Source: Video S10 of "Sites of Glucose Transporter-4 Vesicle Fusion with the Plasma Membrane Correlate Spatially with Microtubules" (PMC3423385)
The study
The authors use live total internal reflection fluorescence (TIRF) microscopy, which lights only a thin layer next to the coverslip, to study microtubules and the traffic of vesicles carrying the glucose transporter GLUT4 in cultured mouse 3T3-L1 adipocytes given insulin.

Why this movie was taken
To view microtubules and vesicle fusion together in one living cell. The adipocyte expresses 3xGFP-EMTB, which labels microtubules, and mCherry-IRAP-pHluorin, a stand-in for GLUT4. pHluorin is a pH-sensitive GFP inside the vesicle: dim in the acidic vesicle, brighter when fusion with the plasma membrane exposes it to neutral medium. The authors score as fusion a signal that appears and then disperses in the membrane. Single greyscale panel: 488 nm excitation and a green emission filter, so both green labels share one channel and mCherry is not shown separately. The cell was serum-starved, then given 100 nM insulin; filming began about 4 min later, at 9 frames per second. The clock (min:sec) runs from 00:00 to 00:32. Scale bar 5 µm.

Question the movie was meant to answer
Where do vesicles fuse with the plasma membrane, relative to the microtubules visible at the cell surface?

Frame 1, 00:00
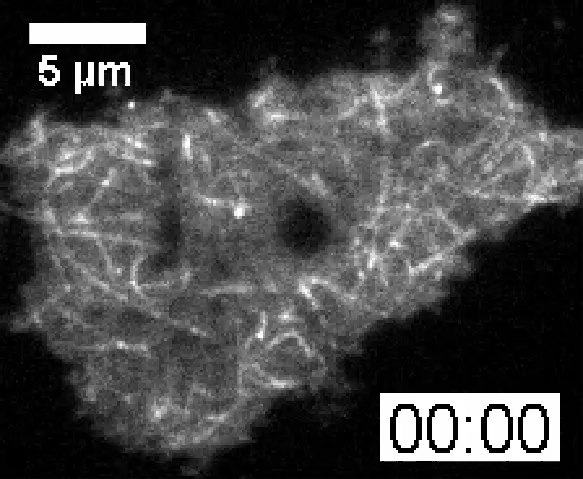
This is the underside of an adipocyte about 4 minutes into insulin, when, as known from other work, Akt signalling drives GLUT4 storage vesicles to the cell surface to raise glucose uptake. Kinesin and dynein can carry these vesicles along microtubules, and tethers and SNAREs then dock and fuse them with the plasma membrane. IRAP travels with GLUT4, so its pHluorin should flare when a fusion pore opens and fade as the protein spreads through the membrane. The experiment asks whether those flares fall beside cortical microtubules, as expected if microtubules deliver vesicles to their fusion sites.

The cell already has a dense cortical microtubule network: EMTB marks curved, crossing filaments reaching toward the margins. Many look like short segments, probably because each microtubule dips into and out of the thin illuminated layer. The haze between them is probably IRAP already in the membrane plus unbound EMTB. The round dark area near the centre and the dark strip to its left may be where the membrane lifts off the glass or a lipid droplet excludes label.

A few compact bright spots stand out, one at the end of a filament segment beside the round dark area. They could be vesicles, fusions or microtubule overlaps; one frame cannot show appearance and dispersal, so none counts as fusion yet.

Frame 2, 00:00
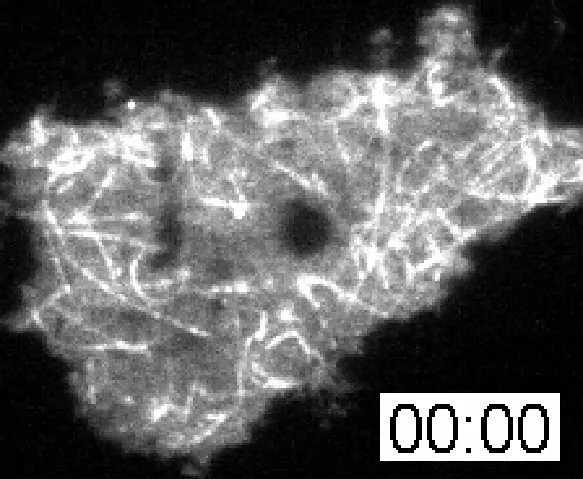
In this first step of about a tenth of a second the adipocyte has barely changed: the cortical microtubules keep nearly the same paths, as expected because microtubules typically grow only a fraction of a micrometre per second. Filaments and the haze between them brighten together across the whole cell, by about half, which points to a change in illumination or display scaling. A burst of IRAP delivery should instead begin at separate points and would not brighten EMTB on microtubules.

The stronger signal does clarify the bright spot beside the round dark area. It stays in place, and a second short filament now appears to meet the first one there, so it could be a microtubule crossing or bend, or a vesicle held at that junction; it is bright enough to saturate the display, which hides its profile. The spot at the upper left margin also persists. No spot appears and disperses, and so short a step could hardly show it, so there is still no fusion to place relative to the microtubules.

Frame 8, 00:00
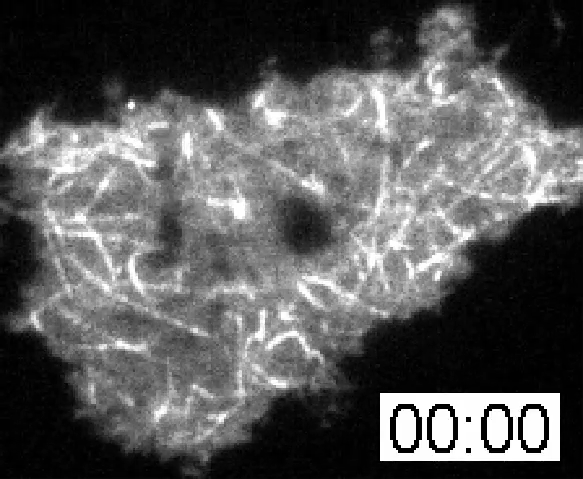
The cortical microtubules are now bending and shifting in depth, reshaping the network in under a second. Below the round dark area, a nearly straight, beaded segment becomes a smooth arch. At the upper margin, a bright crossing resolves into one steep microtubule with a separate hooked segment beside it. Tubulin addition would extend a tip, not bow a whole segment, so motor pulling or actomyosin forces are the likelier cause, though this movie cannot separate them. The long diagonal microtubule on the left stays continuous, so the rearrangement is local.

The spot at the junction left of the dark area widens slightly while staying joined to its filament and does not disperse. Local overlap would do this, and so would a vesicle held there before releasing its IRAP, so it stays undecided. The compact spot at the upper left margin also holds still. I see no convincing fusion yet, and microtubules this mobile mean any flare must be compared with their positions at that same instant.

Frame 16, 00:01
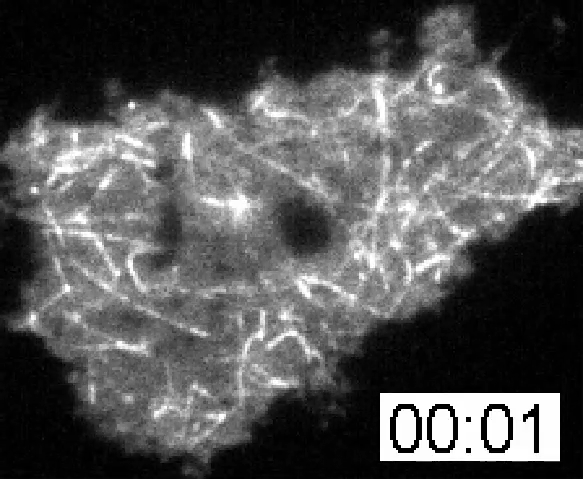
The adipocyte now shows the first good candidate for vesicle fusion, at the junction left of the round dark area. The spot there swells and brightens within about a third of a second, then loses its compact core over the next half second as a soft halo spreads beyond the filament. A fusion pore exposing pHluorin to neutral medium, followed by IRAP diffusing through the membrane, would explain that sequence; bending or overlap alone would not produce a halo on all sides. The site lies at the visible end of a microtubule segment, as expected if the vesicle was delivered along it, but one event could be chance, and EMTB in the same channel blurs the exact position.

A new compact spot also appears at the left margin and persists without spreading, so it may be a vesicle that has arrived, or a fusion not yet dispersed. Elsewhere microtubules keep shifting: above the dark area, a short segment with a thick end becomes a longer, thinner line, probably by settling into the illuminated layer.

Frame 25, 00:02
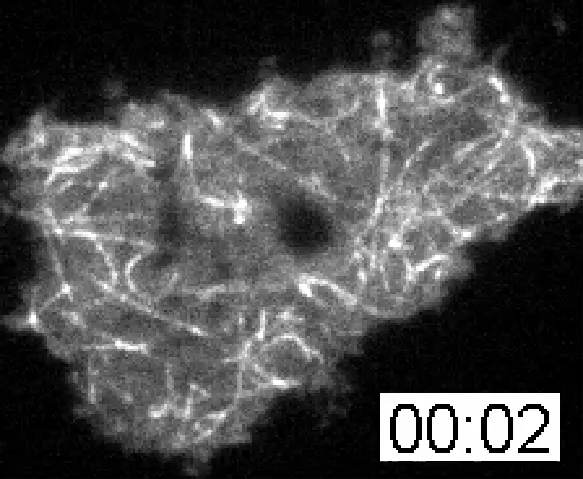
The candidate fusion beside the round dark area is now running its course: over about half a second the halo thins into the surrounding membrane while the adjoining microtubule segment stays bright. That separation strengthens the fusion reading, since IRAP can diffuse away in the membrane whereas EMTB remains on the filament. At the end of the interval a compact spot appears just below the same filament end. It could be a second vesicle at the site or a piece of microtubule dipping into the illuminated layer, and it has not yet dispersed.

The two small spots at the left and upper left margins vanish within a few tenths of a second, without a visible halo. Vesicles leaving the illuminated layer would explain this, though a small, fast fusion is possible. Right of the dark area, a new spot settles among crossing microtubules without spreading, so it may be a docked vesicle or an overlap. Near the lower margin, an angular microtubule rounds into a loop, so the tracks are still being bent.

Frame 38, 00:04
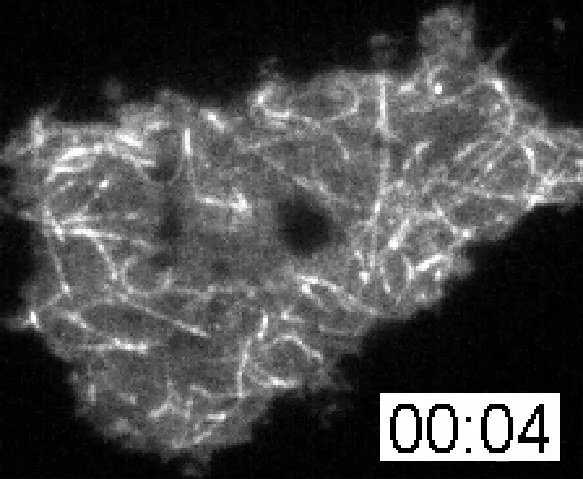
The adipocyte appears to fuse a second vesicle at the microtubule end left of the round dark area. The compact spot left there in the last interval stays bright briefly, then loses its core within about a quarter of a second as a soft halo spreads beyond the filament and thins over the next half second or so. The microtubule segment remains afterwards, so dispersing IRAP explains this better than EMTB dipping into the illuminated layer. Two candidates in quick succession suggest a locally favoured site, perhaps because the microtubule keeps delivering vesicles or tethers cluster there, though residual signal from the first fusion could contribute.

Among the microtubules at the upper left, a patch brightens within a single frame, stays bright for about half a second, then spreads weakly and fades. That sequence makes it a probable fusion too, though the crowded filaments there leave overlap possible. Next to it, a thin microtubule comes into view, curving under the top of the dark strip, perhaps around an organelle. The spots in the upper right lobe and right of the dark area persist undispersed.

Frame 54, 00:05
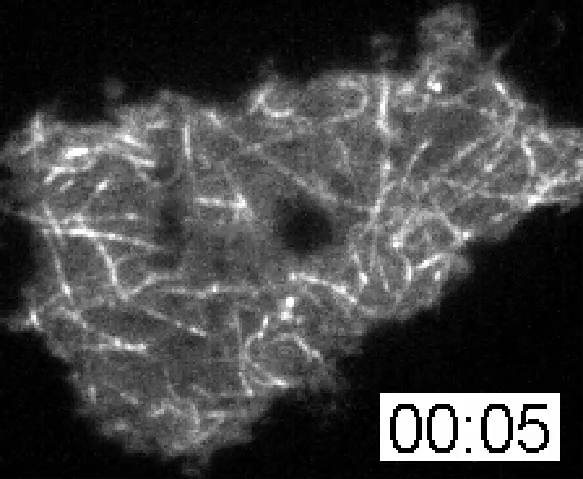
The adipocyte probably fuses a third vesicle at the microtubule end left of the round dark area. A small spot appears just beyond the filament tip and holds for a few tenths of a second; signal then broadens into a soft halo that thins while the filament stays. Leftover IRAP or filament movement could blur this sequence, but repeated flares there strengthen the case for a locally favoured site, perhaps a tethering patch fed by this microtubule.

A new compact spot appears abruptly above the looped microtubule near the lower margin, beside short filament segments, and stays bright for about half a second. It could be a fusion whose IRAP has not yet spread, or a docked vesicle. The long-lived spot in the upper right lobe shifts slightly and gains a neighbour, again without dispersal.

Right of the dark area, microtubules keep bending: a thick segment thins into part of a rounder loop, so possible tracks are still moving as vesicles arrive.

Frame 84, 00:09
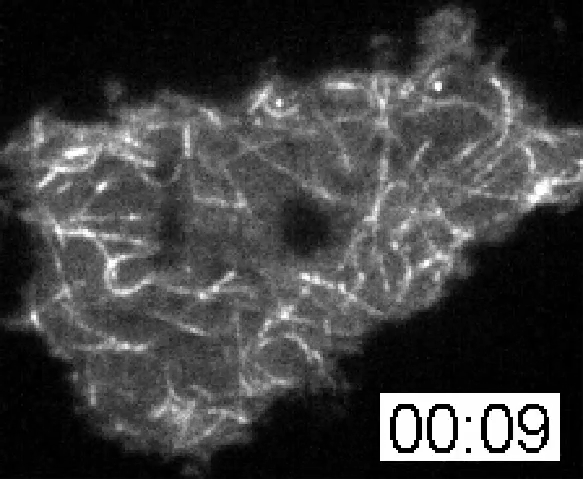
The adipocyte now fuses vesicles at several places away from the round dark area, where I see no clear new flare. The events share a course: a spot appears within about a tenth of a second, holds nearly steady for roughly 0.7 to 1.3 s, then loses its core as a halo spreads on all sides. In other adipocyte work with a pHluorin reporter, abrupt appearance marks the fusion pore opening, and signal pauses at the site before diffusing (PMC4452347). Here too the pore may open first and IRAP leave later, though a faintly visible docked vesicle would look similar.

The clearest is between the looped microtubule and the lower right margin, about a micrometre from the nearest visible microtubule. Another, in the lower lobe, sits against crossing microtubules and spreads near the end of the interval. One of two neighbouring spots near the upper left margin also disperses while its partner stays compact, and a spot farther left there probably does too. The spot pair above the loop lasts longer and fades into a knot on the filaments with little spreading, so it stays unproven. A new spot lies within the hooked microtubule at the upper margin; the upper right spot persists.

On the left, an angular microtubule buckles into a tight hairpin within about a second, then largely holds that shape. This suggests compression, perhaps motors pushing a filament anchored elsewhere, and shows that microtubules can change course while vesicles sit at the surface.

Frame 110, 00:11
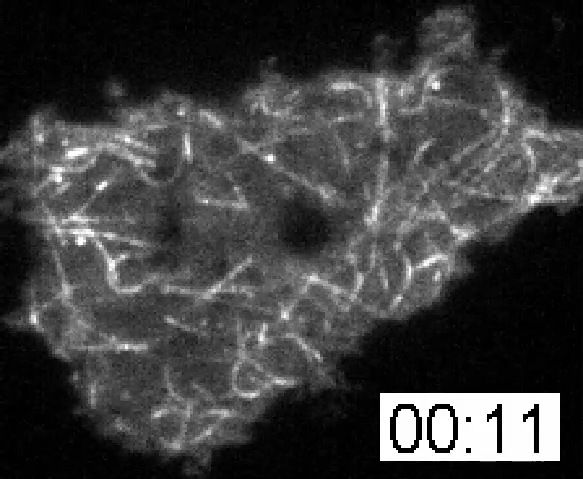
The adipocyte keeps fusing vesicles at new places. The spot inside the hooked microtubule brightens for about a third of a second, then collapses into a haze that fills the hook and thins within about half a second, so IRAP spread there, between the arms of a microtubule rather than plainly on it. Near the lower left margin, a compact spot appears abruptly, holds for about 0.7 s, then broadens and leaves a faint haze around it. IRAP released into the membrane would explain this. The spot lies beside a curved microtubule but roughly half a micrometre or more from it, so the favoured site left of the dark area is not the only one in use, and touching a visible microtubule does not seem to be required.

More vesicle-like spots arrive: one on the long diagonal microtubule above the dark area, one just below the bundled filaments on the left, and one at the upper left. All three lie on or beside microtubules and are still compact. Delivery along the filaments predicts that, but in so dense a network some would do so by chance. The hook itself later fades. The left hairpin keeps its bend while its upper arm dims, probably by lifting out of the illuminated layer, so that buckle is still in place.

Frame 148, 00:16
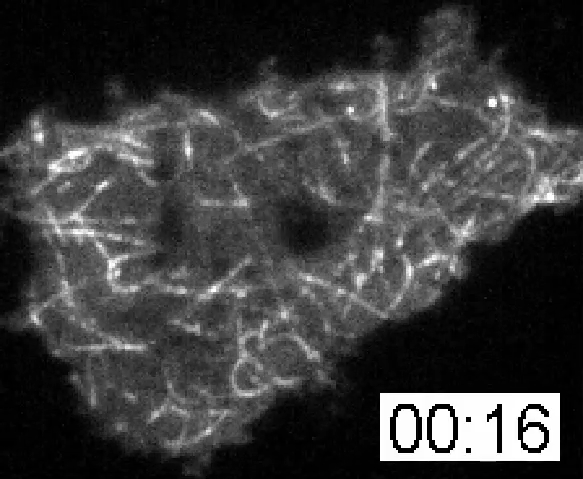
The adipocyte keeps fusing vesicles while other spots merely dwell. The spot on the long diagonal microtubule swells and disperses into a halo on all sides early in the interval, about 0.9 s after it first appeared, and the filament stays visible through it: a clear fusion on a microtubule. The spot at the upper left holds for about two seconds, then gives way to a haze, a probable fusion among crowded filaments. A flare on the upper left bundle spreads almost at once, and late in the interval a brief flare at the favoured corner left of the dark area spreads within a few tenths of a second, so that site is probably used again after a pause of about ten seconds.

Other spots behave differently. One appears abruptly just below and right of the round dark area, stays compact for more than two seconds, then dims over about a second with little spreading, so it could be a docked vesicle that left or IRAP slow to disperse. The spot under the left bundle also fades without clear spreading. New spots beside the steep upper microtubule and next to the curved upper right one have not dispersed.

The tracks turn over meanwhile. The long diagonal microtubule fades after its spot has gone, leaving mainly its lower end, while another comes into view across its path. The curved microtubule atop the dark strip dims, most on its right limb, probably by lifting slightly out of the illuminated layer.

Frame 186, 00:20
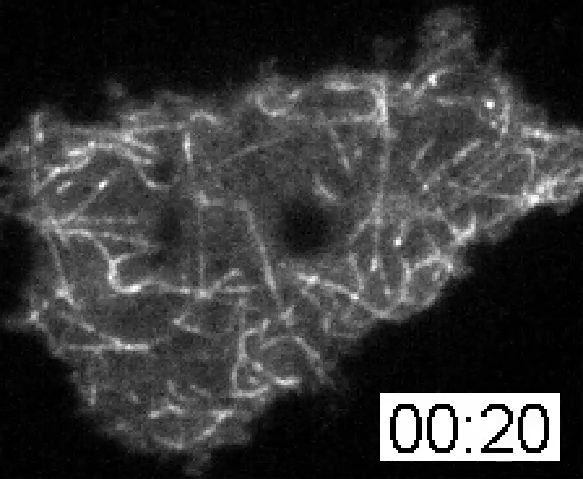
The adipocyte fuses another vesicle at the favoured site left of the round dark area. A spot appears at the microtubule end there, holds for nearly a second, then swells and gives way within about half a second to a faint halo around the filament end. A spot left of the steep upper microtubule, compact until now, also gives way to a haze early in the interval, so it is a probable fusion, although a neighbouring filament brightens there at the same time.

From the favoured point, a long microtubule comes into view running down past the dark area while the spot is bright, and it stays after the spot has gone. Much of its length appears within a second or two, which fits settling into the layer better than tubulin addition. What looked like a microtubule end may therefore be where a filament bends toward the surface, so the favoured site need not be a plus end. A second, fainter microtubule also emerges beside the dark strip.

Right of the dark area, broken segments resolve into continuous, curving filaments while one spot among them stays compact, probably docked. The spots in the upper right lobe and beside the curved upper right microtubule also persist.

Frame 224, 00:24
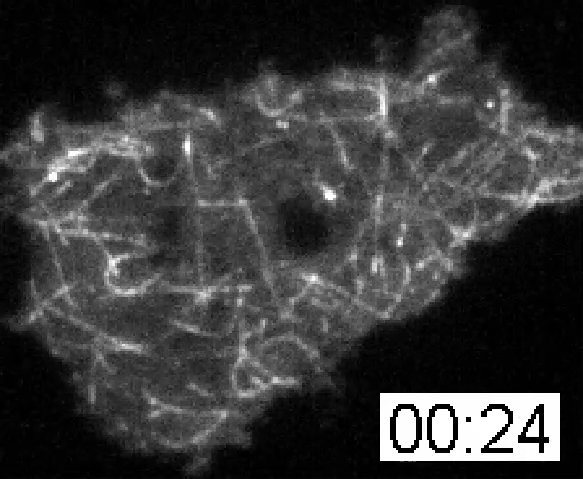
The adipocyte fuses yet another vesicle at the favoured site left of the round dark area. A spot appears abruptly on the upper bend of the long microtubule, holds for about 0.9 s, then broadens into a halo that thins over the next half second or more while the filament stays. The repeat strengthens the case for a locally favoured site. That site now resolves into a sharp corner, where a straight microtubule from the left meets the long one, supporting a bend or crossing over a free end.

Fusion is not confined to it. A spot at a microtubule junction near the lower right margin holds for about half a second, swells, and leaves a haze around the filaments. A spot among the oblique filaments on the right does the same. Just above and right of the dark area, a spot lasts only about 0.2 s before spreading, so the pause between appearance and dispersal varies widely. About a second later a separate spot brightens at the end of a short segment beside it, and another brightens on the upper left bundle. Both remain compact, as docked vesicles or fused vesicles that keep their IRAP would.

Near the lower left margin, a microtubule straightens to the edge, so tracks are still rearranging.

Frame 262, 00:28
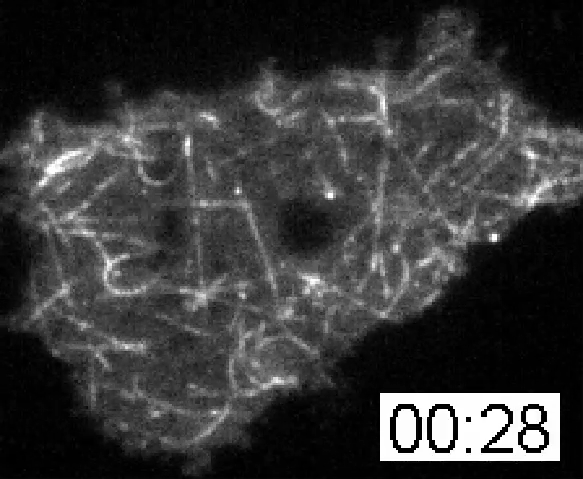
The adipocyte gives one of its most convincing fusions inside the looped microtubule near the lower margin. A bright spot appears there abruptly, holds for about 0.7 s, swells, then becomes a soft haze filling much of the loop, which thins over the next second or so. IRAP spreading through the membrane explains this well. The event starts close to the loop's filaments, but the single channel cannot show whether the vesicle was attached to one.

The spot on the upper left bundle, compact for seconds, also enlarges and gives way to a broad haze, so it is a probable fusion after a long wait, with brightening of the bundle itself as the alternative. A close pair of spots near the upper margin collapses within about a tenth of a second, leaving a weak haze, a possible fusion. At the microtubule junction on the right margin, a spot brightens gradually and fades without a halo, so filament overlap is likelier there. The spot above the dark area dims but stays compact, and does not count.

By the end, new spots sit at the right margin, away from obvious filaments, and just above the favoured corner. Neither has dispersed yet.

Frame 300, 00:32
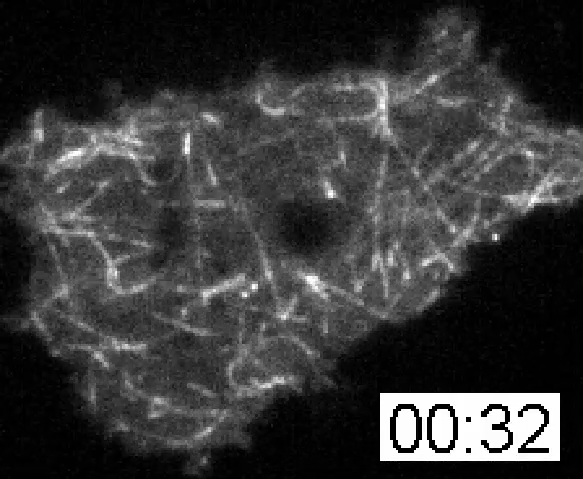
The adipocyte is still fusing vesicles as the movie ends. The clearest event is in the upper right: a spot appears abruptly where two filaments converge, holds for about 0.7 s, then disperses within about half a second into a wide haze while the filaments stay. A brief flare below the round dark area spreads within about a quarter of a second, and a spot near the upper margin loses its core with only weak spreading, so these are a probable and a possible fusion. The right-margin spot stays compact and only dims, so it gives no counterexample to fusion beside microtubules. The spot above the favoured corner vanishes without spreading.

Above the dark area, a second spot joins the long-lived one for about two and a half seconds, then fades with at most a weak haze; the first remains at the end of a filament segment, probably docked. A late pair sits by a thick filament below the favoured corner, undispersed. That corner itself fades, while the left hairpin keeps its bend, so even a repeatedly used site has a track that can leave view within seconds.

Overall, many flares fell on or close to microtubules, but some began half a micrometre to a micrometre from any visible one. In so dense a network, closeness alone cannot show delivery.

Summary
Insulin drives GLUT4 storage vesicles to the adipocyte surface; in other work, kinesin carries them along microtubules before tethers and SNAREs dock and fuse them (PMC12347429). Here EMTB shows a dense cortical network from 00:00, whose microtubules bend and move in and out of the illuminated layer within seconds. Against it, IRAP-pHluorin reports frequent fusion: about two dozen spots disperse into a halo in 32 s, some only probably.

Most share a course. A spot appears within about a tenth of a second, holds nearly steady for roughly 0.5–1.3 s, then loses its core as signal spreads. The first comes at about 00:01, left of the round dark area, and others follow there by 00:05 and at about 00:15, 00:17 and 00:22. Clear fusions elsewhere include one beside the lower loop (about 00:06), the lower lobe and the hooked microtubule (about 00:09), the lower left margin (00:11), the long diagonal microtubule (00:12), inside the loop (about 00:26) and the upper right (about 00:31). Other spots dwell for seconds and fade without visible spreading. The tracks keep changing: a left microtubule buckles by 00:09, and a long one past the dark area is visible by 00:20.

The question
The movie answers the question partly. Many fusions occurred on or close to visible microtubules, such as the repeated site left of the dark area (00:01 to 00:22) and the diagonal microtubule (00:12). Not all did: the fusion beside the lower loop (about 00:06) lay about 1 µm from any visible microtubule, and the lower left one (00:11) roughly half a micrometre or more away. Measured from microtubule positions just before each spot appeared, fusion sites lay a median of about 0.15–0.35 µm from a visible microtubule, against 0.25–0.5 µm for random points in the same cell, depending on how strictly filaments are defined. That difference could be chance, so this cell hints at fusion near microtubules without proving it. Nor does it show delivery, because no vesicle was clearly followed along a filament to its fusion. Both labels share a channel, and microtubules above the illuminated layer are invisible. More cells and separate colours are needed.

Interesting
Five dispersing flares fall within half a micrometre of one microtubule bend or crossing left of the dark area. The same number of fusions placed at random in the cell would rarely put more than two so close, so I am fairly sure this is a hotspot, less so of its cause: clustered tethers or SNAREs, or repeated delivery by one microtubule. Imaging exocyst or syntaxin-4 in another colour would help.

The pause between abrupt appearance and spreading may be a real step. In other adipocyte work, sudden pHluorin signal marks the pore opening, and signal diffuses only later (PMC4452347). Here the pore may open about a second before IRAP escapes, but a weakly acidic docked vesicle could look similar. Brief acid washes during the pause would separate these.

A spot beside the curved upper right microtubule appears abruptly at about 00:16 and fades over more than ten seconds without spreading; one in the upper right lobe is there from 00:00. These could be docked vesicles or fusions that keep their cargo, a mode described for GLUT4 (PMC10600063). I am unsure which; acid washes would help here too.

The left microtubule buckles by 00:09 and keeps its bend to 00:32. Motor forces against a fixed point could do this. I am confident of the bending, not the force; acute dynein, kinesin or myosin inhibition could test it.

